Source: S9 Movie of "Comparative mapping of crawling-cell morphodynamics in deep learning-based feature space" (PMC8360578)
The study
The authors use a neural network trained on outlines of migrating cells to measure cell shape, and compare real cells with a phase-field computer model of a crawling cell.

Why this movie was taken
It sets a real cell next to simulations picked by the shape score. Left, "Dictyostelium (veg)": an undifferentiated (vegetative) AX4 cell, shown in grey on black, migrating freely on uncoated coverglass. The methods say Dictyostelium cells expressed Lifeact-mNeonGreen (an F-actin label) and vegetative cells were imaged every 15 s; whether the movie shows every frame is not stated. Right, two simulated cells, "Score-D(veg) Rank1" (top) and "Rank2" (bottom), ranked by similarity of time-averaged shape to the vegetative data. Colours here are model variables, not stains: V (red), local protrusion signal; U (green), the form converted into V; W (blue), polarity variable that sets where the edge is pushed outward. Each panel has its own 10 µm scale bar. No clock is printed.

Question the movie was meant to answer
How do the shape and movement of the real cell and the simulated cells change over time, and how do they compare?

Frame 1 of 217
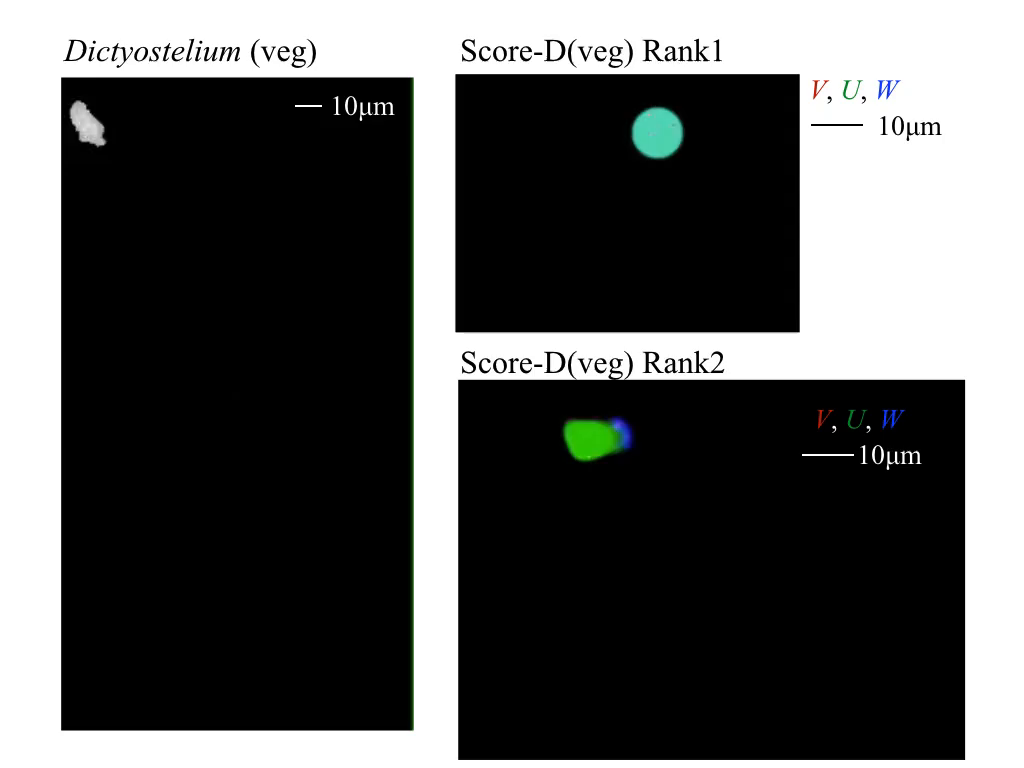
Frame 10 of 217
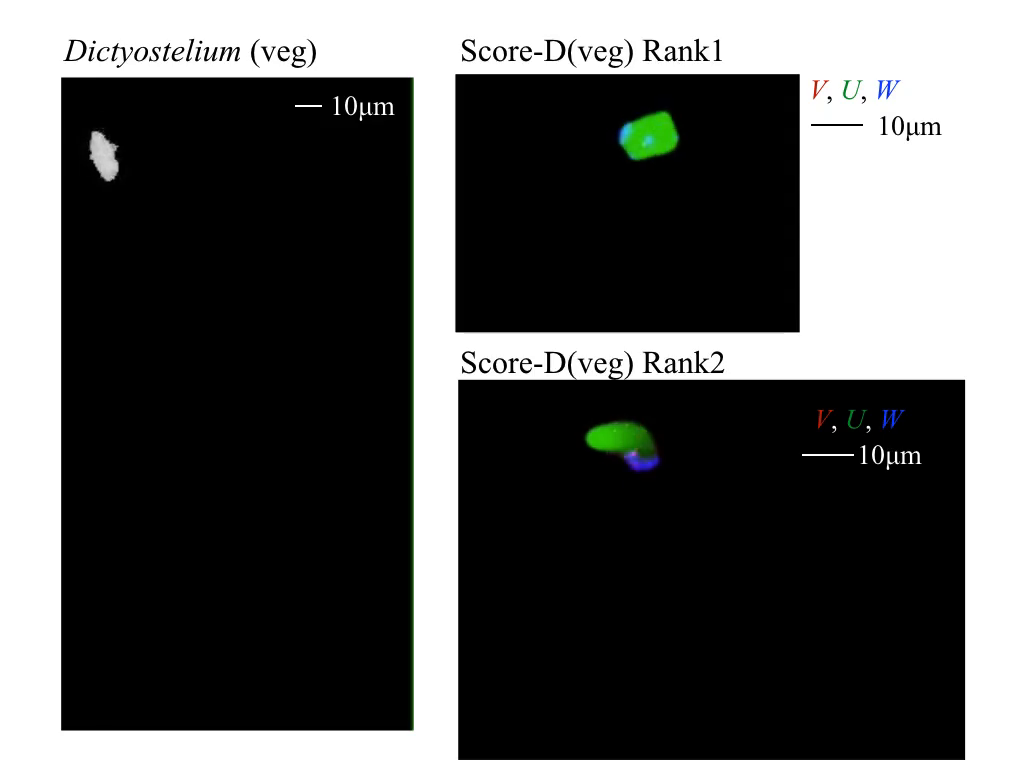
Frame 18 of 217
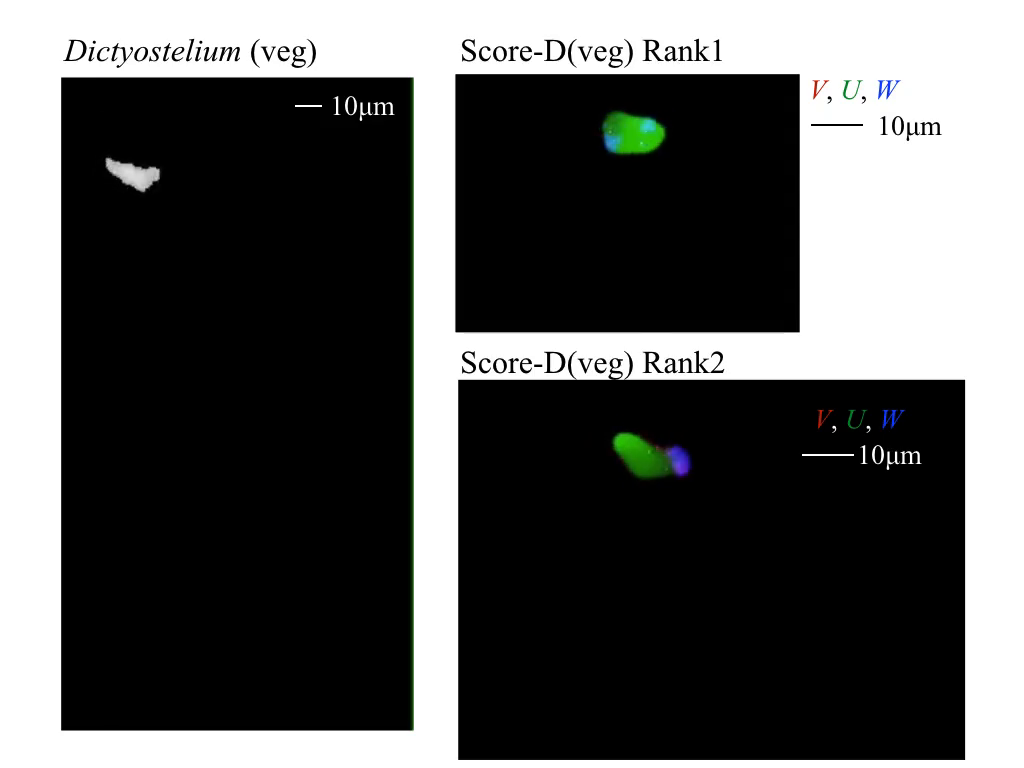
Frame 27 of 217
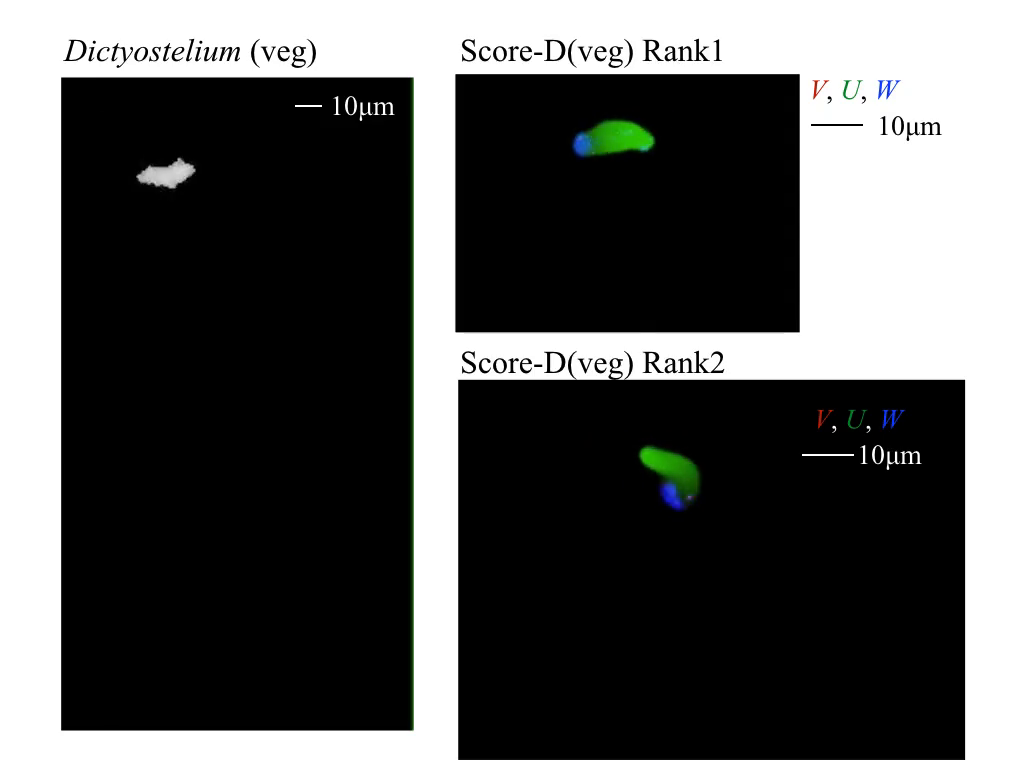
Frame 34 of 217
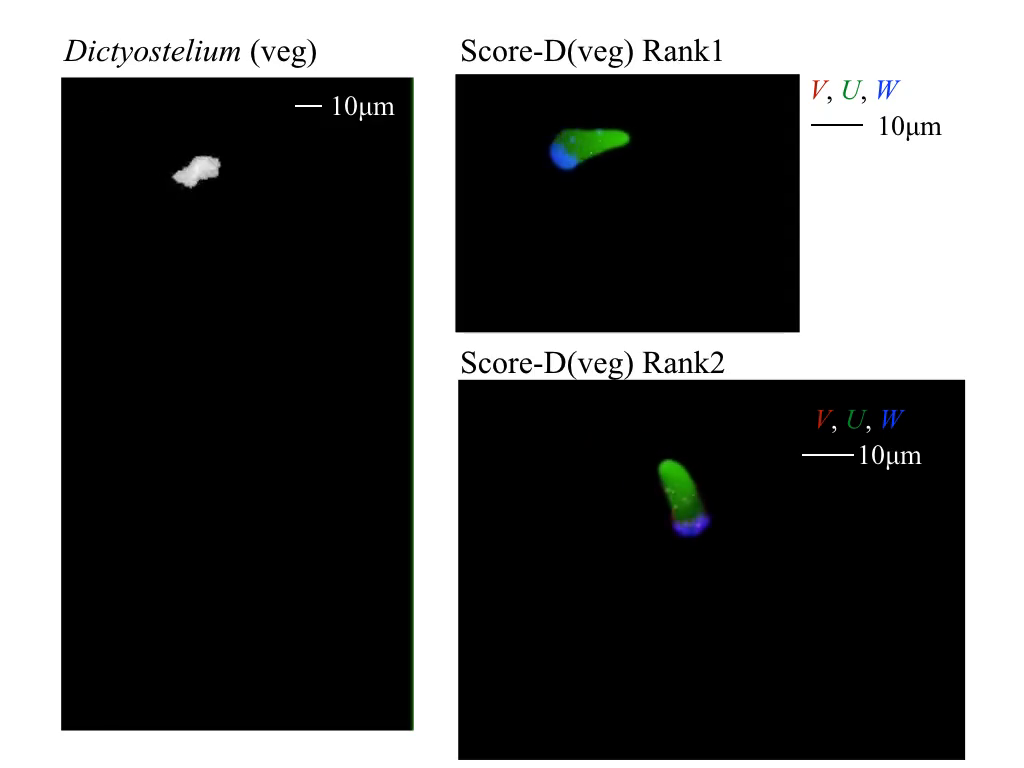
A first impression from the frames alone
Two top-ranked simulations reach similar shapes with different internal fronts. Seen: the Rank1 front usually keeps visible U mixed into its W cap (frames 18, 50-59, 123). The Rank2 front is nearly pure W, with U depleted behind it and V often beside it (frames 7-19, 62, 105, 117). V is rarely visible in Rank1. Both were chosen for similarity to the same real cell type. Inference: similar time-averaged outlines can come from different reaction regimes, so a shape match may not identify the mechanism. Rank1 would have partial U-to-V conversion and a weak or broad front, Rank2 local exhaustion of U. The notes describe U loss in Rank2 but do not draw this contrast.

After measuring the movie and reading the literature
Equal shape scores, different chemistry inside simulated cells
Two computer-simulated cells that match a real amoeba's average shape almost equally well have differently composed front ends, most likely because one simulation drains its rear molecule at the cell edge and the other does not, so this shape score did not separate them.

Two limits come first. The authors' raw fields are not in the movie, so the cause could not be tested in their own simulation; and my coarse copy of the model reproduced the effect only with a softened cell boundary, not a sharp one.

What is seen is clear. Two simulated cells, both ranked as closest to vegetative Dictyostelium, are built differently inside. In Rank1 the advancing front (W, blue) still holds the rear molecule U (green); in Rank2 it is nearly pure W. Displayed U in the front is 57% of the rear in Rank1 and 22% in Rank2, without overlap between frames. A brightness gain cannot create a within-cell ratio. The V claim is weaker: red is easier to see in Rank2, but its typical upper level is almost equal.

The first reader proposed that Rank2 exhausts U by converting it to V. The supplement suggests another cause: Rank2 loses U at the cell edge (chi_U = 50) and Rank1 does not (0), though V decay and W feedback also differ. Over 13 simulated cells in six movies, 5 of 5 without edge loss keep 56-85% of U in front, and 8 of 8 with it keep 21-45%. This is not a clean experiment: three of the five also have faster U decay. The two that do not (56%, 70%) still lie above all eight.

In the copy with the broadest boundary, Rank1 gave 0.46-0.54 and Rank2 0.21-0.25. Changing edge loss alone moved Rank1 to 0.23-0.28 and Rank2 to 0.39-0.44, an incomplete rescue. V was lower in Rank2, against exhaustion by conversion. With a sharp boundary there was no contrast, and lowering V decay also reduced front U. Edge loss is therefore the likely main cause, not a proven one, and other parameters contribute.

That averaged shape does not identify mechanism is fair within this model. Scores are 5671 and 5798, and the eleven best vegetative matches hold four sets without edge loss and seven with it. Yet outlines in the clip are not the same: Rank2 is less compact (solidity 0.84-0.89 against 0.94-0.95). Finer shape or movement measures might separate them. Nothing here says which chemistry real cells use.

The authors printed the mixed parameters; I found no passage comparing inner fields. A supplementary figure on chi_U could not be viewed and may show part of this. Three searches found no closer paper. It is a modest example of a familiar modelling problem, with a likely correction of cause: loss at the edge more than conversion.

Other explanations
1. First reader's version: Rank2 exhausts U by U-to-V conversion, Rank1 converts partly. Against: in the broad copy V (98th pct) is lower in Rank2, 0.05-0.12 v 0.53-1.22, and depletion followed chi_U in both directions. For: front U is about half the rear even at chi_U=0, and lowering mu deepened depletion in the sharp copy, so conversion and V decay shape part of the gradient. About 0.12 as main cause of the contrast. V level in the copy depends on tuned noise.
2. Display scaling only. Against: a per-panel gain cancels in the front/rear ratio, and the class split holds in 13 of 13 cells. Offset, nonlinear display or clipping of U before export were not excluded and could change its size. About 0.05 for the whole U contrast; about 0.6 that the V-visibility difference is mainly masking and scaling.
3. V decay, W feedback or rho (mu, kW1, rho also differ). For: the sharp-copy mu effect; kW1=10, mu=0.3 gives the highest ratio among chi_U=50 cells (0.45); incomplete rescue of Rank2. Against: chi_U alone brings Rank1 to the Rank2 range in the broad copy. Likely secondary.

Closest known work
PMC8360578 (source; opened): same simulations, parameters and score. It prints both chi_U values among the top matches. Left as new: the measured front U contrast and its link to chi_U, unless S6 Fig shows it.
Not opened, search openings only: PMC3291540 (phosphoinositides, Rho GTPases and cell shape in a 2D model), PMC7728230 (review of migration models), PMC3310873 (excitable cortex and memory model of pseudopods). None, in what I saw, compares shape-matched parameter sets. That different parameters can fit one summary is established modelling knowledge. Three searches returned no other match; this is a thin search.

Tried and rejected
Sharp-boundary copy (part of 37): no contrast, or reversed; counts against the mechanism. Lowering mu in that copy also lowered front U. Outlines really alike in this clip: no. Higher raw V in Rank2: not supported. First panel script printed nothing, replaced. A first short copy run at full noise lost polarity, so noise was reduced. S3-S5 sweep movies, including the mu sweep, and S8 were not opened (five-movie limit).

